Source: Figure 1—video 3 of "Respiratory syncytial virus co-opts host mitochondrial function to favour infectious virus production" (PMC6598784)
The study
The authors infect cultured human cells with RSV and use imaging, respiration measurements and dyes to examine mitochondrial organisation and function during infection. They also use drugs and siRNAs against the cytoskeleton and its motor proteins.

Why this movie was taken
It is the drug-treated member of a set of three live recordings; the other two are a mock-infected cell and an infected cell without the drug. A549 cells (human lung epithelial line) express CellLight Mitochondria-RFP (red, mitochondria) and were infected with eGFP-rRSV (MOI 3), a recombinant virus that makes infected cells express eGFP (green). Nocodazole (17 µM), which depolymerises microtubules, was added at 6 h post-infection. Single panel, resonant scanning confocal. The caption says imaging covered 6–8 h post-infection with a frame every 10 min, but the printed clock runs from 00:00:00.000 to 00:03:16.757, so the true time scale is uncertain. No scale bar is visible.

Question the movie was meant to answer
How are mitochondria distributed over time in an RSV-infected cell when microtubules are depolymerised?

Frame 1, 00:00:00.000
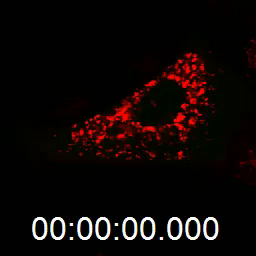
The cell is a lung epithelial (A549) cell whose mitochondria, marked by Mitochondria-RFP, occupy the cytoplasm all around the nucleus, which shows as a dark area crossed by a few faint pieces, probably mitochondria above or below it. Normally kinesin carries mitochondria outward along microtubules and dynein carries them back toward the microtubule-organising centre beside the nucleus, while actin and organelle tethers add short-range movement and anchoring (PMC5793800). Their distribution therefore reflects a balance of motors. A virus that shifted this balance toward dynein would gather mitochondria near the nucleus, perhaps on one side. Nocodazole removes the tracks, so the movie tests whether mitochondria in an RSV-infected cell can still be relocated without them.

At the start, the mitochondria are dispersed, not collected at one pole. Dense clumps lie against the nucleus on several sides, many others reach into both tapering ends, and smaller, dimmer fragments fill the cytoplasm below the nucleus. Most appear as short pieces. The companion mock-infected cells have long tubules, while the infected cell without drug also has mostly short pieces, so infection may contribute as well as microtubule loss, and the coarse resolution here may exaggerate it. eGFP is faint but already fills the whole cell, nucleus included, and is missing from the neighbours, which supports early infection of this cell. It also outlines thin cytoplasm with few mitochondria at the left-hand tip and along the opposite side. One frame cannot show whether the mitochondria are moving, or how completely the microtubules are gone.

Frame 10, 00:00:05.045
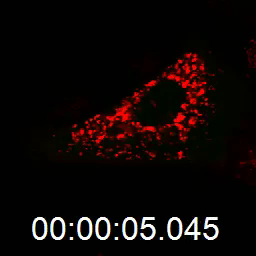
The mitochondria hold their positions over this interval. The clumps against the nucleus, the pieces in both tapering ends and the small fragments below the nucleus can be matched almost one to one with the previous frame, with no directed run, fusion or fission, and no gathering toward one side. eGFP remains faint.

This stillness is what lost microtubule tracks would produce, since kinesin and dynein would have nothing to carry mitochondria along, but it is weak evidence so far. Even with intact microtubules, many mitochondria pause or stay tethered for several seconds, so a 5 s step could look the same. Nor does the near-identity tell us which clock is right. In the companion mock-infected and untreated infected cells, mitochondria change visibly over one step of their own printed clocks (about 8 and 10 s), so the close match may say more about this drug-treated cell than about the true interval.

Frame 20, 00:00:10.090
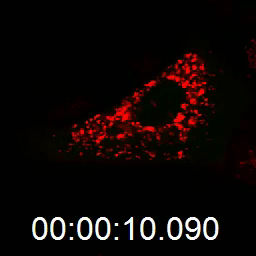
The mitochondria stay where they were for a second interval. Even the small, well-separated fragments in the thin cytoplasm below the nucleus, where a directed run would be easiest to spot, keep their places relative to one another, and no clump against the nucleus gains or loses a recognisable member. eGFP has not visibly risen.

This adds modestly to the case that motor transport is quiet. In other mammalian cells, a mitochondrion being carried along a microtubule typically moves at some tenths of a micrometre per second, so over the printed 10 s a moving one should have travelled a few micrometres, and none is seen to. Usually only a minority move at any moment, however, so the stillness is expected from microtubule loss but does not prove it. It also says little yet about slower, infection-driven gathering, which could take minutes to hours to show.

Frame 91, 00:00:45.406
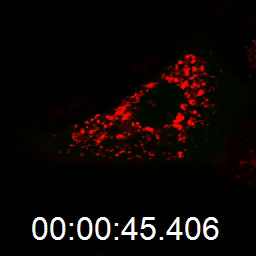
The mitochondria are making small local adjustments but are not being transported. Over these 35 s on the clock, both tapering ends, the rim of the nucleus and the cytoplasm below it keep nearly the same mitochondria, with no gathering at one side of the nucleus. The changes are slight and local. One mitochondrion near the lower cell edge now looks curved, a few in the left-hand end outline an arc, and a clump against the nucleus is more clearly resolved into two. These could be bending and nudging by actin or thermal motion, though a small focus shift could produce the same shapes, so I would not call the separation fission. The upper-end group has also crept toward the nucleus, by only about 2% of the nuclear width since the start.

If the clock is right, the longer window strengthens the case for quiet transport, since a sustained motor-driven run should by now have crossed much of the cytoplasm. That fits lost microtubules, although nothing here shows the microtubules themselves. eGFP in the nucleus is up by about 15% since the start, a first small sign that the reporter is accumulating, but infection-driven redistribution may not yet have had time to develop.

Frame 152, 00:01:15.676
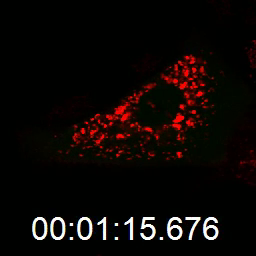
The mitochondria are jostling rather than travelling, but those in the upper end and beside the nucleus are creeping together. After another 30 s on the clock, both tapering ends and the thin cytoplasm below the nucleus remain populated, and no side of the nucleus has gained mitochondria at another's expense. The curved mitochondrion near the lower edge has kept its bend, so that shape is probably real. The arc in the left-hand end is less distinct, which suits local wobble or focus better than a stable rearrangement.

The upper-end group has now moved about 4% of the nuclear width toward the nucleus since the start, in many small steps, and mitochondria on both sides of the nucleus have slid a little toward the left-hand arm. Mitochondria in the lower neighbouring cell stay put, so this is not movement of the whole field. The surrounding cytoplasm has probably shifted as a block. In other cells, nocodazole frees GEF-H1 from microtubules and activates RhoA, so that the cells contract (PMC7399486), but the movie does not report actomyosin.

eGFP in the nucleus has risen by about a third since the start, so reporter is accumulating while the mitochondria stay dispersed.

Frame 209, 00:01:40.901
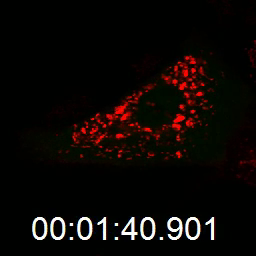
The mitochondria stay in their neighbourhoods while one at the outer side of the upper end becomes drawn out. A faint thread already linked it to a small spot nearer the margin, and over these 25 s its body lengthens and lines up with that thread, although the distance to the spot hardly grows. It may be a tubule under tension, or close neighbours lining up. In other cells the kinesin KIF5B pulls out such tubules (PMC7478960), so a few drug-resistant microtubules could act here, though actin or its myosins, or the shifting cytoplasm itself, could stretch an existing tether.

Below the left-hand cluster, short pieces that have lain in a row for some time now form a fine line, probably a row of fragments or one thin mitochondrion.

The slow inward creep continues: the upper-end group is now about 5% of the nuclear width closer to the nucleus than at the start, which keeps contraction possible. Both arms remain populated and no side of the nucleus gains mitochondria, even though eGFP in the nucleus has risen by about 60% since the start and is still missing from the neighbours. Reporter production is therefore outpacing any visible rearrangement.

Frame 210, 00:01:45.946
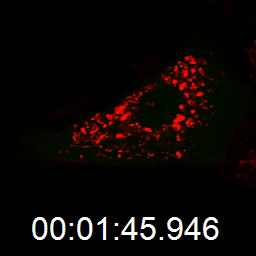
The mitochondria remain parked, with only local wobble over these 5 s. In the thin cytoplasm below the nucleus, the curved mitochondrion and its neighbours keep their order and spacing. One short piece at the lower edge looks slightly more tilted, a change small enough to be thermal jostling or noise. Neither tapering end empties and no side of the nucleus gains mitochondria.

The drawn-out tail at the outer side of the upper end is still there and has not lengthened. A tubule being pulled by kinesin would probably have extended by now, so a stalled tether or two aligned neighbours fits at least as well.

The fine line below the left-hand cluster persists in the same place, so it may be a thin mitochondrion or a row of fragments. Its stability says nothing about whether microtubules remain there. eGFP is still dim but holds the level it has gradually built up, about 1.6 times its starting value in the nucleus.

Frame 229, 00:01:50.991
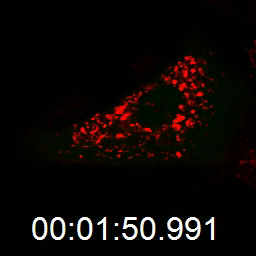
The mitochondria stay parked for another 5 s. The large clumps beside the nucleus, both tapering ends and the row of small pieces along the lower edge keep the same members in the same order, and shifts of individual fragments are well under their own length. After nearly two minutes on the clock, this looks like organelles confined to small cages, where thermal and perhaps actomyosin forces nudge each mitochondrion. The cages themselves are not quite fixed: the upper-end group has crept toward the nucleus since the start, by about 5% of the nuclear width, keeping its members together. A cytoplasm that slowly deforms and carries its organelles would do this without motors walking on microtubules. In other cells, crowded cytoplasm, intermediate filaments and contacts with the ER provide confinement; which of these acts here is not visible.

The drawn-out tail at the upper end persists without lengthening, which further weakens active pulling by kinesin. The fine line below the left-hand cluster keeps its main segment and its gap, so a row of fragments remains as likely as one thin mitochondrion. eGFP is about 70% above its starting level in the nucleus, yet no one-sided gathering has begun.

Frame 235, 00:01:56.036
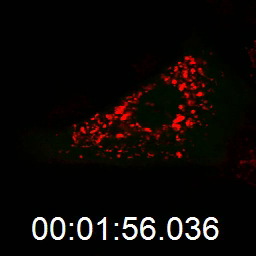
The mitochondria stay confined to their neighbourhoods for another 5 s. The large clumps beside the nucleus and the members of both tapering ends can be matched one to one. In the thin cytoplasm below the nucleus, the bright clump and the curved mitochondrion at the lower edge only wobble slightly, which needs no more than thermal or weak actomyosin nudging. The drawn-out tail in the upper end has not lengthened, so it still looks like a static tether or aligned neighbours.

The parts of neighbouring cells at the field edge also keep their mitochondria in place. All these cells share the nocodazole, so this fits a general loss of tracks rather than something peculiar to this cell, although 5 s is too short to exclude ordinary pausing. eGFP remains very faint and no one-sided gathering has begun, but a slow, infection-driven redistribution would not be expected to show over this interval.

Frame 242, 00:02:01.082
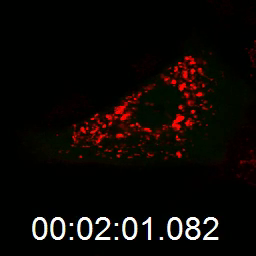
The mitochondria remain parked for another 5 s. The clumps beside the nucleus, both tapering ends and the small pieces below the nucleus keep the same members, with shifts no larger than slight local wobble. The curved mitochondrion at the lower edge has held its bend since 0:45, so it is probably restrained at more than one point or set in that shape by its surroundings, although two touching pieces could look alike. The drawn-out tail in the upper end is also unchanged.

Lost microtubule tracks remain the simplest explanation, but a stressed cell short of ATP would also have stalled motors and weak actomyosin jostling. Mitochondria-RFP shows where mitochondria are, not whether they are energised, so this movie alone cannot separate the two. eGFP remains very faint, and no one-sided gathering has begun.

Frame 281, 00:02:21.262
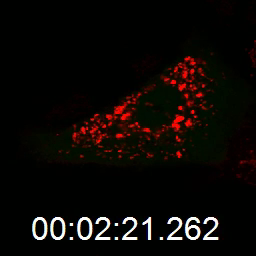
The mitochondria stay in their neighbourhoods over these 20 s while the cytoplasm around them keeps creeping. The upper-end group edges a little closer to the nucleus, and its displacement since the start has reached about 6 to 7% of the nuclear width, with mitochondria in the lower neighbouring cell nearly still. Several short pieces along the lower edge, on the side toward the left-hand end, also move very slightly inward, while the bright clump on the same edge holds still. Drift of the whole field would have carried all of them, so parts of the cytoplasm probably moved separately, perhaps pulled by actomyosin, which needs no microtubules. The lower-edge step is close to the limit of what can be seen, and local flow or thermal wobble remains possible there.

The curved mitochondrion now looks more compact and less clearly bent, so I trust less my idea that its bend is held at several points. The tail in the upper end has not lengthened.

eGFP in the nucleus is now about twice its starting level, so the reporter is clearly accumulating. Mitochondria still occupy both arms, and no side of the nucleus gains them.

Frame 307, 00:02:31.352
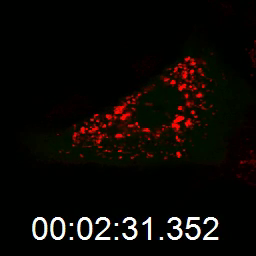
The mitochondria stay confined for another 10 s, and the small inward shift along the lower edge does not continue. Those short pieces keep nearly the same spacing from one another and from the bright clump on the same edge. A brief local tug or passive wobble fits this better than steady contraction of that edge, although the upper-end group still inches toward the nucleus.

The drawn-out mitochondrion at the outer side of the upper end is beading. Its body now shows a rounded part and a small bright bead at the base of the tail, and the thread from the bead to the outer spot is thin and dim but still continuous. Matrix drawing into beads along a tether, or close neighbours becoming easier to resolve, would both explain this; without a break I would not call it fission. The outer spot has barely moved, so kinesin-driven extension looks still less likely.

Mitochondria still occupy both arms, no side of the nucleus gains them, and eGFP in the nucleus is slightly more than double its starting level.

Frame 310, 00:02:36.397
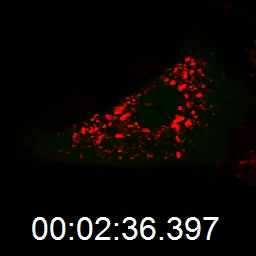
The mitochondria did not visibly relocate over these 5 s. The short pieces along the lower edge keep their order and spacing, so their earlier inward shift has neither resumed nor reversed. A patch of cytoplasm that settled into a new position would behave this way, whereas an elastic tug would probably have recoiled, though the step was too small to decide. The bright clump on the same edge looks slightly more upright and compact, a change no larger than its usual flicker.

In the upper end, the beaded mitochondrion and the small outer spot remain joined by a faint thread and in place, so neither retraction nor extension of the tail is seen.

One small isolated piece does differ from the rest. The most distal one in the left-hand arm has crept steadily toward the main cluster and now lies about a tenth of the nuclear width closer to it than at the start, while the cluster itself has stayed. Slow local drag by actin would suit so gradual a movement better than a motor run.

No side of the nucleus gains mitochondria, and eGFP keeps rising slowly. This adds to the evidence for quiet long-range transport, but attributing it to lost microtubules needs comparison with the infected, untreated cell.

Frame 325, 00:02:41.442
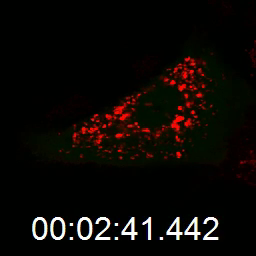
The mitochondria again stay parked over these 5 s. The few isolated pieces farthest out in the left-hand end are informative, because they have open cytoplasm to cross and few neighbours to block them. The most distal piece, which had been creeping toward the main cluster, pauses in this step, and the others move only by wobble well under their own length. A single piece moving slowly while its neighbours stay behind is too local for contraction of the whole end, and too gradual and limited to look like a dynein run if the clock is right.

Along the lower edge, the short pieces and the bright clump keep their order and spacing. The clump has lost some of its upright, compact look, so that shape was probably flicker or slight rocking rather than remodelling. The patch of cytoplasm that shifted inward by 2:21 still shows no clear recoil, which mildly favours settling over an elastic tug. eGFP is still dim but more than double its starting level in the nucleus, and no side of the nucleus gains mitochondria.

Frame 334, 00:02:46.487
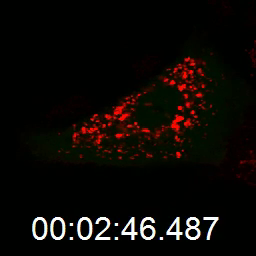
The mitochondria remain confined, but a few along the lower edge toward the left-hand end may have slipped slightly outward. The outermost isolated piece there and its nearest neighbours sit a little closer to the tip, by well under their own length, while the bright clump farther along the same edge and those beside the nucleus barely move. A shift of the whole field would have carried them all equally, so local relaxation of the cytoplasm is possible, although the displacement is close to the flicker limit.

If it persists, it could be a partial, delayed recoil from the inward shift seen by 2:21, which would weaken my preference for settling over an elastic tug. Passive wobble remains as likely, and one small step does not indicate kinesin-driven transport. No side of the nucleus gains mitochondria, and eGFP remains very faint.

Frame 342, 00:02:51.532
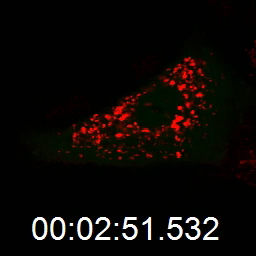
The mitochondria did not visibly relocate over these 5 s. The outermost isolated piece along the lower edge toward the left-hand tip and its neighbours keep the places they held at 2:46, so their possible outward slip neither continues nor reverses. A kinesin-driven run should have carried them noticeably farther, so local relaxation of the cytoplasm or passive wobble remains more plausible, with the displacement too small to choose between them.

The bright clump on the same edge and the clumps beside the nucleus also keep their places and neighbours, apart from slight changes in outline within the usual flicker. Both arms keep their mitochondria and no side of the nucleus gains any, although eGFP in the nucleus is now about 2.3 times its starting level. Expression of the viral reporter has therefore advanced without the mitochondria gathering. This fits a need for microtubules, but this cell alone cannot show that the drug is the reason.

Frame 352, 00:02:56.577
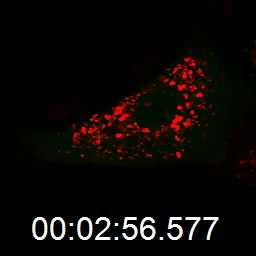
The mitochondria remain confined, with a small inward wobble along the lower edge. One isolated piece toward the left-hand end and another farther along that edge sit slightly closer to the cell centre, by less than their own length, while the bright clump on the same edge and those beside the nucleus hold still. Coming after the possible outward slip at 2:46, this looks like fluctuation about a fixed neighbourhood. Thermal or weak actomyosin forces could rock a loosely held patch of cytoplasm this way, so I now put less weight on lasting recoil or settling there.

In the upper end, the faint thread still joins the beaded mitochondrion to its small outer spot, without lengthening. A tether that lasts this long without growing looks like a static link rather than a tubule being pulled.

Both arms keep their mitochondria, no side of the nucleus gains any, and eGFP continues its slow rise.

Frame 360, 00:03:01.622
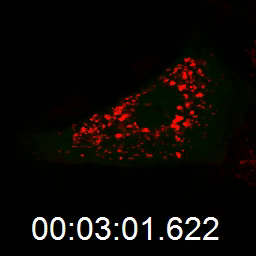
The mitochondria did not visibly relocate over these 5 s. Along the lower edge, the short pieces and the bright clump keep their order and spacing, and the small inward displacement seen at 2:56 is not followed by further travel. One dim pair there now looks like a single short rod lying along the edge. Two neighbours coming into line or into the optical section would explain this, and with so faint a signal I would not call it fusion.

Over three minutes on the clock, the lower-edge pieces toward the left-hand arm have mostly fluctuated, but the upper-end group has accumulated a shift of about 8% of the nuclear width toward the nucleus. The eGFP-outlined margin at that end has not visibly retracted, so the mitochondria and cytoplasm moved inside a cell edge that stayed in place. Slow actomyosin flow could do this, as could reshaping of the cell; neither is reported here. It is far from a collapse onto the nucleus.

Mitochondria still occupy both arms, no side of the nucleus gains them, and eGFP is about 2.4 times its starting level in the nucleus. If the printed clock is right, three minutes is still too short to test whether infection can gather mitochondria slowly without microtubules.

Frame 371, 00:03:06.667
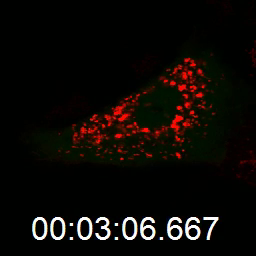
The mitochondria remain confined over these 5 s, and the small movements along the lower edge do not look shared. One compact piece there sits slightly closer to the cell margin and toward the bright clump, by less than its own length, while the rod-like pieces beside it and the isolated piece nearer the left-hand tip shift hardly at all. Independent jostling of each mitochondrion within its own surroundings would look like this. The optical plane probably changed in this step, however: mitochondria in this cell brighten together while those in the lower neighbour dim. I would therefore not read biology into so small a move.

The fine line below the left-hand cluster again appears broken into separate pieces, which suits a row of fragments. The clumps beside the nucleus and both arms keep their members and no one-sided gathering has begun. eGFP in the nucleus steps up more than before, but the thin cytoplasm does not brighten with it, so part of that step may also come from the change of plane.

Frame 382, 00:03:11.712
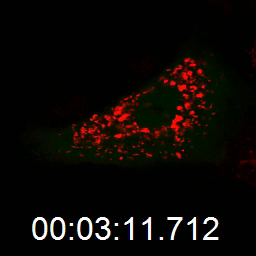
The mitochondria stay confined over these 5 s, and the compact piece at the lower edge that had edged toward the margin and the bright clump now sits slightly back the other way. The step is close to the flicker limit, but a reversal is what a mitochondrion rattling in a small cage would show, whereas a motor-driven run or steady contraction should have carried it onward. Its rod-like neighbours and the bright clump keep their places, so no shared movement is apparent along this edge.

The fine line below the left-hand cluster keeps its pieces and its gap, so it still cannot be settled whether it is a row of fragments or one thin mitochondrion partly outside the optical section.

The clumps beside the nucleus and both arms keep their members, and no one-sided gathering has begun. eGFP in the nucleus rises again, to nearly three times its starting level, while the thin cytoplasm hardly changes. A shift of the optical plane toward the nucleus, added to continuing reporter synthesis, would explain that difference.

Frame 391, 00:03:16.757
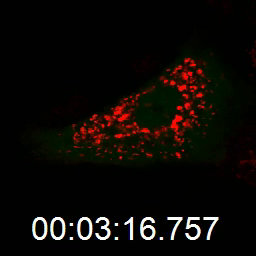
The mitochondria end the recording close to the neighbourhoods where they began: spread around the nucleus and into both arms, with none of the one-sided gathering a shift toward dynein would produce. Over these last 5 s the compact piece at the lower edge, its rod-like neighbours and the bright clump move no more than the usual flicker, and the fine line below the left-hand cluster again looks partly broken. What has accumulated since the start is slow creep: the upper-end group lies about 9% of the nuclear width closer to the nucleus, and mitochondria flanking the nucleus have slid about 6% of that width toward the left-hand arm.

eGFP fills this cell, nucleus included, at about three times its starting level, while the neighbours stay dark. This supports infection with viral gene expression under way, although the last few steps may include a change of optical plane. The thin cytoplasm at the left-hand tip and along the opposite side still holds few mitochondria. Without tracks, kinesin could not repopulate such margins, but they were already sparse when the recording began.

Quiet transport fits microtubule loss. In the companion infected cell without drug, mitochondria gather around the nucleus within a similar printed time, so their failure to do so here is meaningful, though it rests on one cell in each condition.

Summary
Kinesin and dynein normally position mitochondria along microtubules, so nocodazole should leave them largely parked. From 0:00 to 3:16 on the clock, the mitochondria stayed as short pieces around the nucleus and into both arms of the cell, with local wobble and no sustained directed runs.

Two slow changes ran through the whole recording. First, small shifts accumulated. The upper-end mitochondria crept toward the nucleus, by about 5% of the nuclear width at 1:40 and about 9% at 3:16, and those flanking the nucleus slid about 6% toward the left-hand arm. Mitochondria in the lower neighbouring cell stayed nearly put. A thin thread joined one upper-end mitochondrion to an outer spot throughout, without lengthening.

Second, eGFP rose. It was faint at 0:00 but already filled this cell, and in the nucleus it reached about 1.6 times its starting level at 1:40, 2.3 times at 2:51 and 3 times at 3:16, while neighbours stayed dark. This supports infection with ongoing viral gene expression. In the last three images the nucleus brightened faster than the thin cytoplasm and the neighbour's mitochondria dimmed, so a change of optical plane probably inflates the final step.

Three minutes seems too short for such accumulation. In the companion recordings, 20 images likewise carry a clock of under three and a half minutes, and the untreated infected cell there gains far more eGFP and reorganises its mitochondria. The printed clock therefore probably understates real time, and arguments from motor speed are insecure.

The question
With microtubules targeted by nocodazole, mitochondria in this eGFP-positive cell stayed dispersed on several sides of the nucleus and did not gather, even as eGFP rose. About 29% of the mitochondrial marker lay more than two nuclear radii from the nuclear centre both at the start and at the end.

The companion infected cell without drug shows what gathering looks like. Its mitochondria were already biased to one side, and the share beyond two nuclear radii fell from about 16% to under 1%, mostly by 1:45 on its clock, so the arms emptied. The mock-infected cells kept long tubules. The comparison supports the idea that infection needs microtubules to gather mitochondria.

It does not prove it. Each infected condition is one cell, the two cells began with different distributions, no marker shows that microtubules were lost, and the time scale is unreliable: 40 images at 5 s match neither the caption's interval nor its two-hour span.

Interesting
1. eGFP increases without obvious mitochondrial gathering, whereas both occur together in the untreated infected cell. Viral gene expression may proceed despite microtubule disruption. I am confident of the rise, which is steady before the late change of plane, and less sure of its cause, since eGFP maturation could contribute. Test with verified timestamps, viral RNA measurements and eGFP curves with and without nocodazole.

2. Thin cytoplasm at the left-hand tip and along the opposite side holds few mitochondria from the first frame onward. It may have emptied when the tracks were lost, or may always have been sparse. I am confident of the pattern, unsure of its origin. Test by imaging before and after the drug, staining tubulin, washing nocodazole out and adding nocodazole to uninfected cells.

3. The upper mitochondria creep inward together throughout, while the eGFP-outlined cell margin does not visibly retract. In other cells nocodazole activates RhoA through GEF-H1 and causes contraction (PMC7399486), which could pull this cytoplasm, though cell reshaping or focus change might contribute. I am fairly sure of the shift and have low confidence in the mechanism. Test with ROCK or myosin II inhibition, an actin marker and z-stacks.

